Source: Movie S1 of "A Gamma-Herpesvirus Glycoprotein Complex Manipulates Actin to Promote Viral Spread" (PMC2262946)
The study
The authors use murine gamma-herpesvirus-68 (MHV-68) in cultured cells to ask how a herpesvirus gets from an infected cell to its neighbours, and whether viral glycoproteins affect the infected cell surface.

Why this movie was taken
It is a live view of infected cells, to go with images of fixed cells. BHK-21 cells (hamster kidney fibroblast line) were infected for 16 h at 1 p.f.u./cell with MHV-68 whose glycoprotein M (gM) is tagged with eGFP. There is no drug treatment and the virus carries no gene deletion. gM is an abundant virion glycoprotein, so single tagged virions can be seen by confocal microscopy; gM is also present on cell membranes, so not all green signal is virions. Top panel: gM-eGFP (green). Bottom panel: phase contrast of the same field. One frame about every 7 s for 2.5 min; the clock is printed in seconds. Scale bar 20 µm.

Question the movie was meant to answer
What does the surface of infected cells look like in real time, where is the gM-eGFP signal, and does either change over minutes?

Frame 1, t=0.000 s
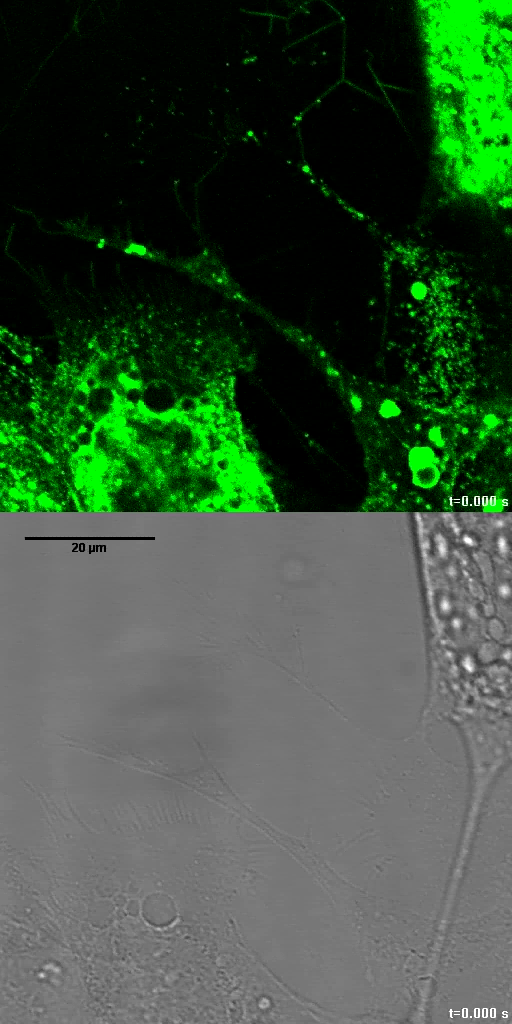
The system is a set of BHK-21 fibroblasts late in lytic MHV-68 infection. Fibroblasts normally spread with actin-supported lamellae and filopodia, and leave retraction fibres where they pull back. In herpesviruses generally, gM is a membrane-spanning glycoprotein that reaches the trans-Golgi membranes where capsids gain their final envelope (PMC2329910), and exocytosis then delivers virions and glycoprotein to the surface. The experiment asks whether that surface is remodelled, where gM sits on it, and whether either changes over minutes.

By 16 h, two cells are packed with gM-eGFP, so synthesis is well advanced; the signal is saturated there. Vacuoles in the lower cell exclude gM and match round profiles in phase. This cell's margin bears a fringe of fine, roughly parallel projections, sharp in phase but only faintly gM-lined. A long tapering process and thin, branched fibres carry faint continuous gM with brighter beads.

Beyond the gM-lined fibres lie about 20 isolated gM puncta, roughly 0.4 µm wide. Phase shows fine fronds beside some of them that carry no continuous gM, so these are the best candidates for single virions held on distal membrane. Bodies about 2.5–4 µm across, one ring-shaped, are far too large and are probably gM-rich vesicles or blebs. The thick phase-visible process at the right is gM-dark near the upper cell; lower down it overlaps a granular gM patch, so its own gM cannot be judged. One frame cannot distinguish growing protrusions from retraction fibres.

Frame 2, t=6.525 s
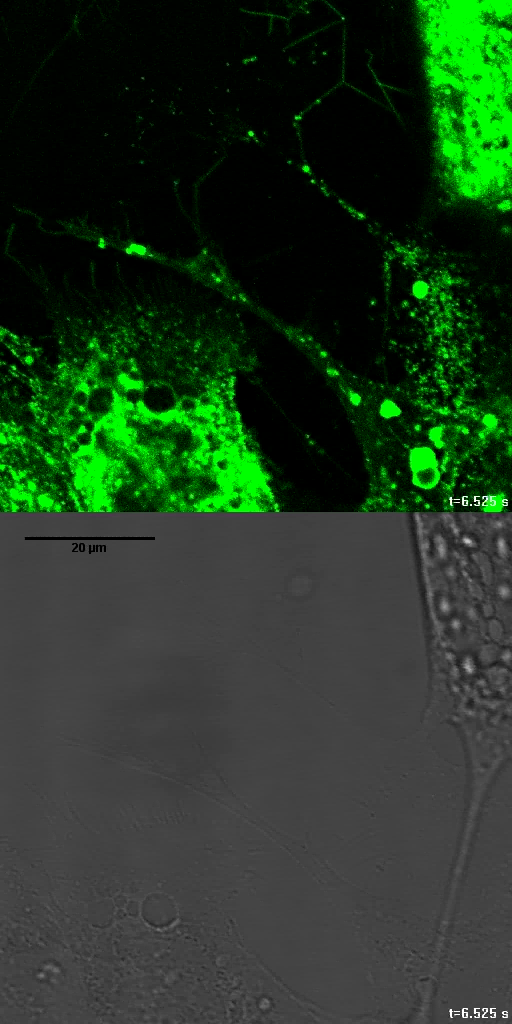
The infected surface holds its architecture over these 6.5 s. The long process, the branched fibres and the fringe keep their layout, and the beads on the thin fibre crossing the gap stay essentially in place. Microtubule motors, at about 1 µm/s in other cells, would have carried a bead several micrometres, so those beads are probably anchored, or drifting too slowly to see. Filopodial growth or virion surfing at a few µm/min would be barely detectable over this interval, so neither is excluded.

The gM-rich compartments are slightly less still. One body at the base of the process rounds up and shifts about 0.6 µm, which fits a deformable membrane vesicle. The ring-shaped body keeps its gM-poor interior. In the granular patch below the upper cell most puncta can still be recognised, but they shift more than the beads on the fibre, probably through local jostling or vesicle traffic. Fibres fade in phase because illumination dropped; gM shows they have not retracted.

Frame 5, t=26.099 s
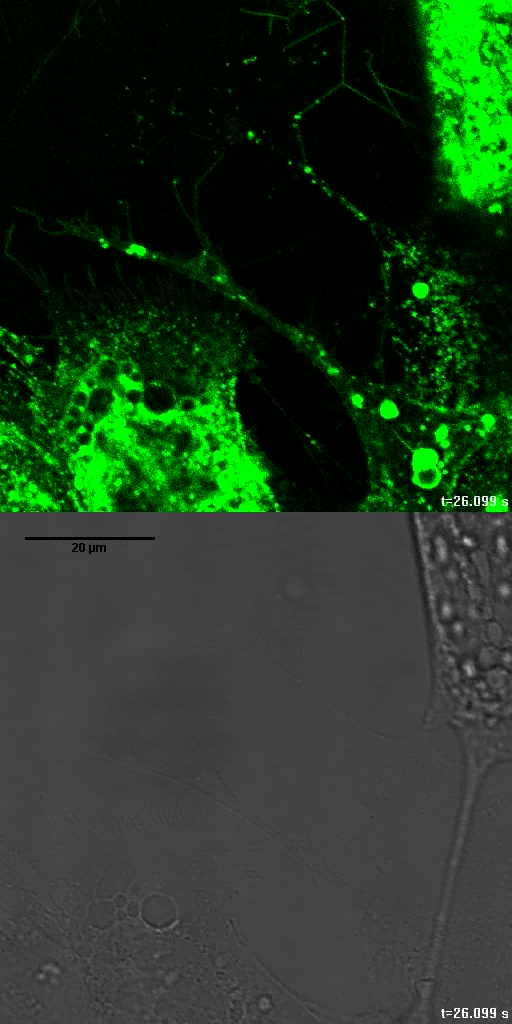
The infected surface stays structurally stable for another 20 s, and its gM stays in place with it. The process, branched fibres and fringe neither extend nor withdraw appreciably, and the main beads along them keep their order and position to within about 0.5 µm. That caps their net speed near 1.5 µm/min, so sustained surfing, about 2 µm/min for papillomavirus on HeLa protrusions (PMC2518865), is now unlikely for these beads. They are probably tethered virions or membrane varicosities held by the fibre's cytoskeleton.

The small gM-rich body at the base of the process is more mobile: it swings about 1 µm toward its larger neighbour by 20 s, then partly recoils. This looks like a body on an elastic or slack attachment, not one being carried.

The granular patch keeps reorganising and its puncta look sparser. A streak of gM along its lower edge, already there at 6.5 s, joins a bright body beside it, which suggests a membrane edge or fold more than a chance line of vesicles. The ring-shaped body reads as a hollow vesicle pressed against a solid gM-rich one.

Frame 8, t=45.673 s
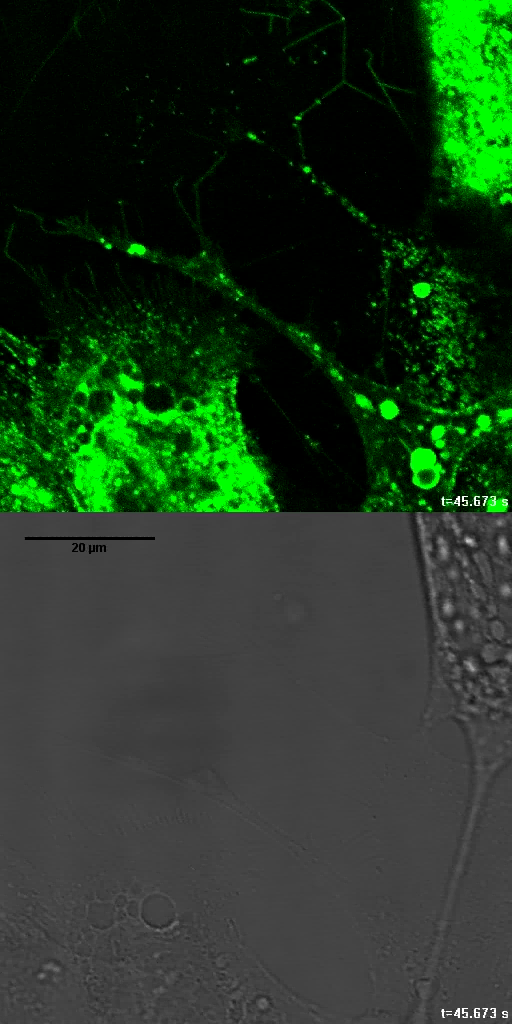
The infected surface keeps its overall shape for another 20 s, while gM-rich membrane in the long process and at its base changes locally. A round body at the base nearly holds its place until about 39 s, then within one 6.5 s step it stretches and its centre shifts about 0.7 µm toward its larger neighbour. A short pull along the process, or membrane deforming between two blebs, could explain this. The two bodies stay separate, so this is not fusion. A varicosity within the process meanwhile moves about 1.2 µm the other way, away from the base, so no common flow carries them.

The chain of beads on the thin fibre crossing the gap keeps its order and position, strengthening the case for tethering. The granular patch's fine puncta still rearrange, but the streak of gM along its lower edge persists, supporting a real membrane edge or fold.

The lower cell's fringe neither grows nor withdraws measurably, and its large vacuoles remain intact in phase, so no surface-wide remodelling is evident on this timescale.

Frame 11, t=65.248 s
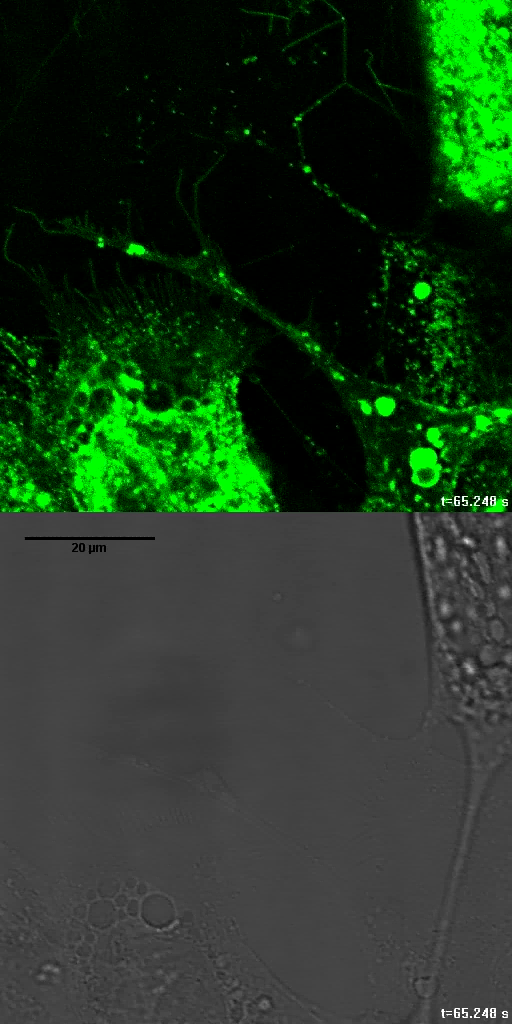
The gM-rich membrane bodies at the base of the long process keep adjusting while the surface around them holds its layout. The small elongated body lunges about 1.4 µm toward its larger, rounder neighbour in the first step, recoils about 0.6 µm in the next and then stays. The neighbour, which had hardly moved until now, drifts about 0.8 µm toward it, leaving the centres about 3 µm apart with a gap still between them.

A thin, straight gM-lined thread had pointed from the solid body beside the hollow vesicle toward this larger neighbour since 0 s. It is still there at 52 s and gone by 59 s, as the neighbour's drift gets under way. The thread may have been a membrane tether that broke or retracted and so freed the body, although it could also have left the optical section.

Phase shows the beaded thin fibre curving on to the upper cell's lower corner, so it is probably a membrane extension or retraction fibre of that cell. Most beads along it stay within a micrometre of their places, consistent with tethering. The patch's puncta still rearrange, without a clear loss of gM over this interval.

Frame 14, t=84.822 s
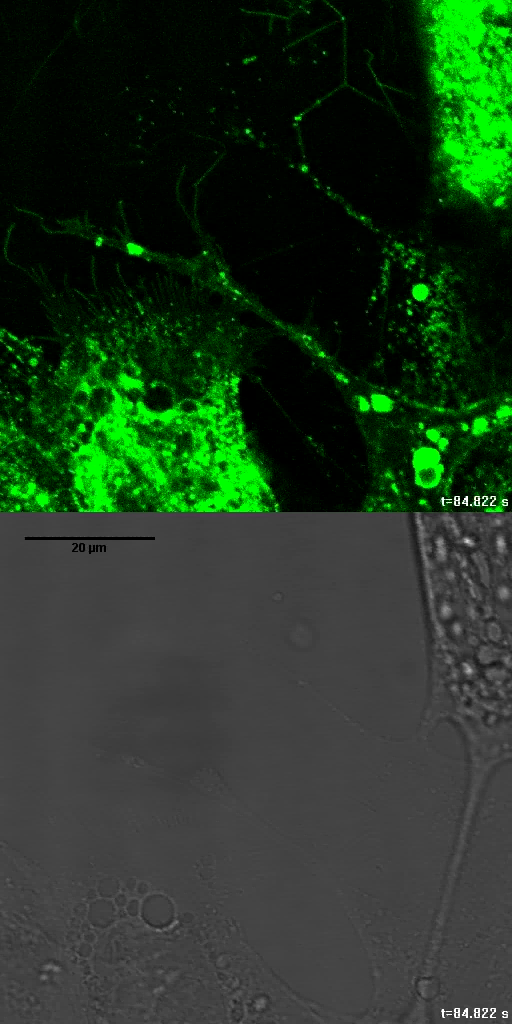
The gM-rich bodies at the base of the long process keep deforming as separate compartments, while the fibres around them hold their layout. The larger of the paired bodies loses its round outline and elongates toward its smaller neighbour. The centres are now a little under 3 µm apart, but a thin dark gap remains, so pressing or tethering fits better than fusion. Just below, a lobed body resolves by 78 s into two touching rounded ones, still distinct at 85 s. It may have pinched apart, or two vesicles may have rolled into the confocal plane. Such pliability suits membrane-bound bodies rather than rigid virus aggregates.

Along the process, some bright varicosities shift by up to about 1.2 µm toward its base, while those near its tip barely move. For the most mobile one this returns it to where it sat at 26 s, before its outward shift, so the movement is back-and-forth sliding or stretching of membrane, not net transport. The granular patch loses about a fifth of its signal, mainly on the side toward the thick process. Nothing shows gM leaving it, and thin fibres become visible alongside, so a change of focus is the likelier cause.

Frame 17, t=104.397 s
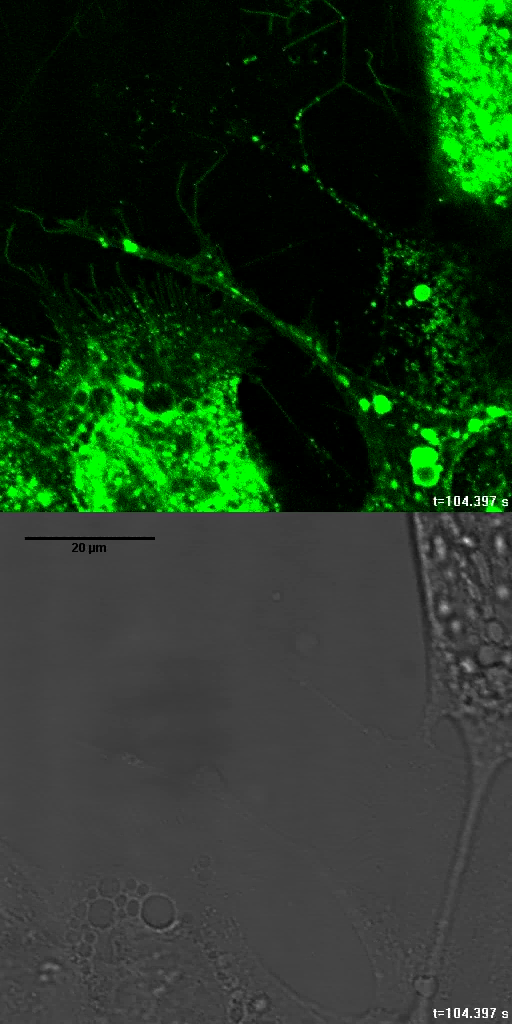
The infected surface stays much as it was, but some of its finest extensions behave as if slack or weakly anchored. The upper cell's beaded fibre keeps its path, yet its sharp bend relaxes into a smooth arc while the next bead along barely moves. This probably reflects loosened tension or attachment at the bend. A bright gM punctum at the faint outer continuation of that fibre shifts roughly 1.6 µm toward it over 20 s, but about 1.1 µm of that comes in a single step and it undoes a shift the other way between about 39 and 78 s. A swaying loose strand explains this better than surfing.

Near the process base, the larger paired body rounds up again, so its elongation was reversible. The gap to its smaller neighbour all but closes at 91 s and reopens by 98 s, so the two can touch, or nearly touch, without fusing. The two touching bodies below return to one elongated profile; overlap, rolling or optical sectioning explains them better than pinching apart.

The lower cell's fringe carries more visible gM than at the start. Phase already showed its projections at 0 s, so this is mainly existing projections becoming visible, through focus or gM spreading into them; growth of a micrometre or two at the tips cannot be excluded.

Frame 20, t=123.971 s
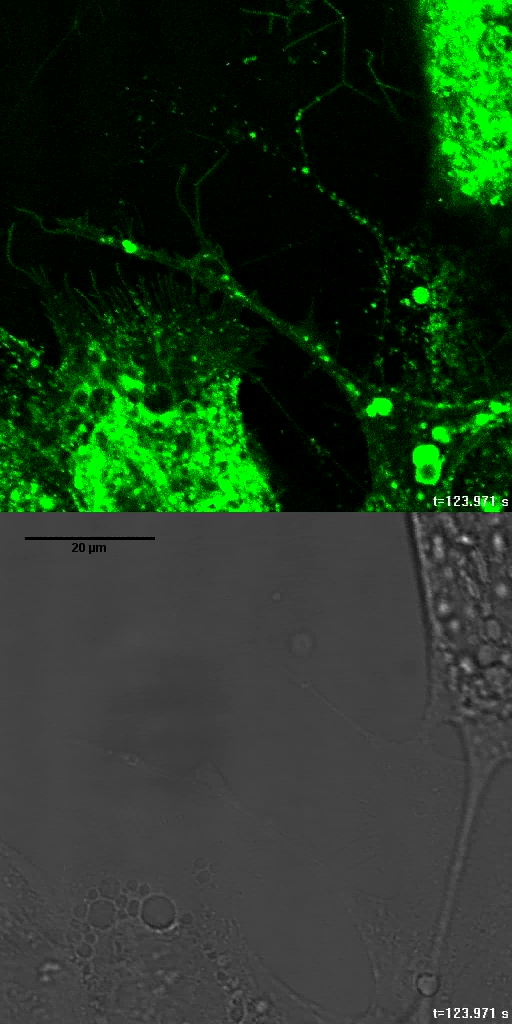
The paired gM-rich bodies at the base of the long process come into lasting contact, while the fibres and fringe around them hold their layout. The smaller body stays separate until about 111 s, then shifts roughly 1 µm within one 6.5 s step to press against its neighbour, and unlike the near-contact at 91 s this one holds. The pair still has two lobes at 124 s, so docking, partial fusion and simple overlap in the optical section all remain possible.

Just up the process, an elongated varicosity advances about 2 µm toward the base over the interval, while those further out move less. Local transport or sliding of membrane toward the base is now more plausible than before, though one varicosity does not establish a general flow.

The hollow gM body coincides with a round profile in phase, supporting its identity as a membrane-bound vesicle. The punctum beyond the beaded fibre swings back about 0.6 µm, as expected of a swaying strand and not of steady surfing.

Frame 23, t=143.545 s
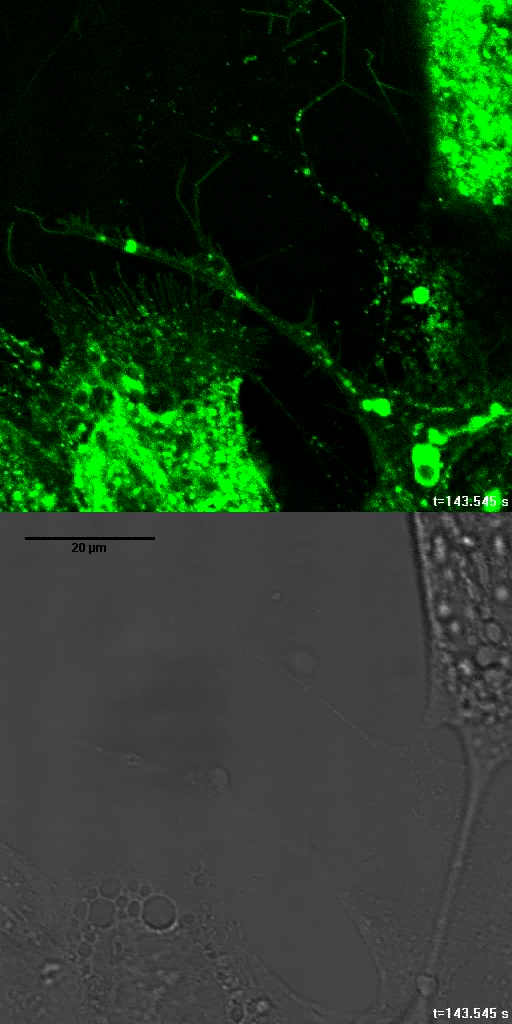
The infected cell's process appears to bleb in this interval. In phase, its branch point shows only a faint outline at 124 s, becomes lumpy by 130 s, and carries a sharp round swelling about 3.5–4 µm across at 137 and 144 s. Nearby structures do not sharpen at the same moment, so a simple focus change is unlikely, and gM shows no matching bright body, only its dotted membrane. A membrane bleb that fills from the process fits best; a body arriving from the medium is less likely.

The paired gM-rich bodies at the process base stay in contact, but the smaller one pivots round its neighbour and the pair lengthens without merging into one sphere. Fully fused vesicles would usually round up within this time, so docking, a narrow membrane neck or optical overlap fits better than completed fusion. Nearby, a gM-rich body stretches until it appears continuous with the chain of bodies beside it. They may be swellings of one tubule, or separate vesicles brought together in the confocal section.

The varicosities along the process stop advancing toward its base, so steady transport loses support and brief membrane sliding explains both intervals better. The beaded fibre and fringe hold their layout.

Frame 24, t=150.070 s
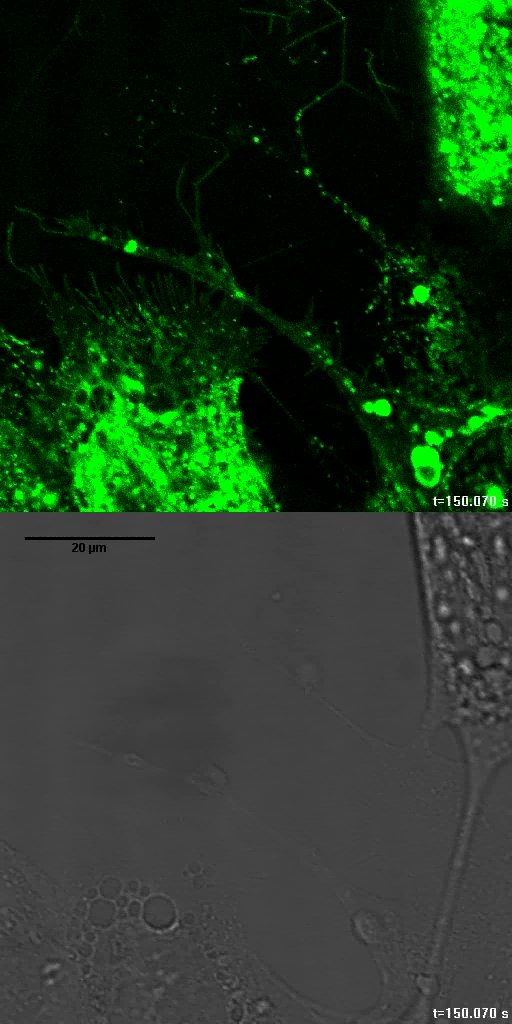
A second rounded swelling, about 4–5 µm wide, appears at the edge of the process base within one 6.5 s step; phase showed at most a slight bump there before. It overlaps the smaller of the paired gM-rich bodies but is centred about 2 µm from the pair's middle, and it gains no bright gM of its own. Neighbouring structures keep the same sharpness in phase, so a fast membrane bleb is likelier than the pair coming into focus, although a loose vesicle settling from the medium could look the same. The earlier swelling at the branch point is still there.

The chain of gM bodies that looked continuous with the one above the hollow vesicle now breaks up: a gap opens, with one small gM body left between the two parts. A tubule could have pinched, thinned or tilted out of the confocal section, but this favours separate vesicles that briefly lined up. The paired bodies stay in contact, and the larger lobe rounds up again while the waist remains, so complete fusion is still not supported.

The fringe, beaded fibre and process varicosities barely move. Across 2.5 min, gM stays on a persistent set of surface projections, with faster change confined to blebs, local membrane bodies and puncta; no sustained virion transport is resolved.

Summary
In these infected BHK-21 cells, abundant gM-eGFP fills the cell bodies and lines surface projections. Newly made gM probably reaches them through the secretory pathway, though no delivery event was seen. At 0 s the fringe, long process and branched fibres are already there, and this layout lasts to 150 s. About 20 isolated puncta, roughly 0.4 µm wide, lie beyond the gM-lined fibres. Eleven gM spots in that area could be followed throughout; nine ended within 0.6 µm of their start and two moved about 1 µm, as expected of particles tethered to distal membrane. Most beads on the fibres stay as still. Varicosities in the process slide back and forth by about 1 µm, and one advances about 2 µm toward the base between 104 and 124 s, then stops.

Larger gM-rich bodies at the process base are livelier. Two close from about 5 to 3 µm apart between 39 and 52 s, nearly touch at 91 s, part again, join by 117 s and remain bilobed at 150 s, so complete fusion is unsupported. A thin gM thread near them vanishes between 52 and 59 s. Round swellings, probably blebs, appear in phase on the process at 130–137 s and at its base at 150 s. The beaded fibre's bend relaxes by 104 s. The fringe's gM grows more visible, but phase shows its projections at 0 s, so little of this need be growth. The granular patch's fine puncta rearrange throughout without clear direction, and its signal falls by about a quarter, possibly through focus.

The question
The movie answers this largely. The infected surface carries a fringe of fine projections, a long process and thin branched fibres, some of the finest visible only in phase. gM is in the cell bodies, continuously but faintly along proximal projections, and in beads, isolated puncta and larger bodies; the 0 s frame shows this best. Comparing 0, 85 and 150 s shows a stable overall architecture and gM distribution, with local membrane movement over seconds, clearest at 52, 91, 117, 137 and 150 s.

The isolated puncta are probably single virions, as the legend to a companion movie also proposes, but size alone does not prove it, and no release or transfer to a neighbour is resolved. Without uninfected or gM-deficient cells, the movie cannot show that infection or gM caused the projections.

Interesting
1. Round swellings about 4 µm wide appear on the process within one or two 6.5 s steps, without a bright gM body. In a companion movie of the same field taken slightly later, similar swellings come and go repeatedly along this process, which supports blebbing; in a muscle stem cell, a bleb took about 1 min to retract (PMC4632591). I am fairly confident. Imaging membrane and actin cortex together, with myosin inhibition and uninfected cells, would test whether infection drives it.

2. Paired gM-rich bodies press together yet stay bilobed for at least 33 s. They could be docked vesicles, blebs joined by a neck, or bodies overlapping in the optical section. I am confident they deform, but not about their connection. Fast z-stacks, photobleaching one lobe, and correlative electron microscopy would separate these.

3. The lower cell's vacuoles, up to about 5 µm across, persist with gM-poor interiors. They may be swollen endosomes or macropinosomes, perhaps a response to infection. Their persistence is clear; their identity is a guess. Dextran uptake, Rab5 and LAMP1 labelling, and counts in uninfected cells would test it.

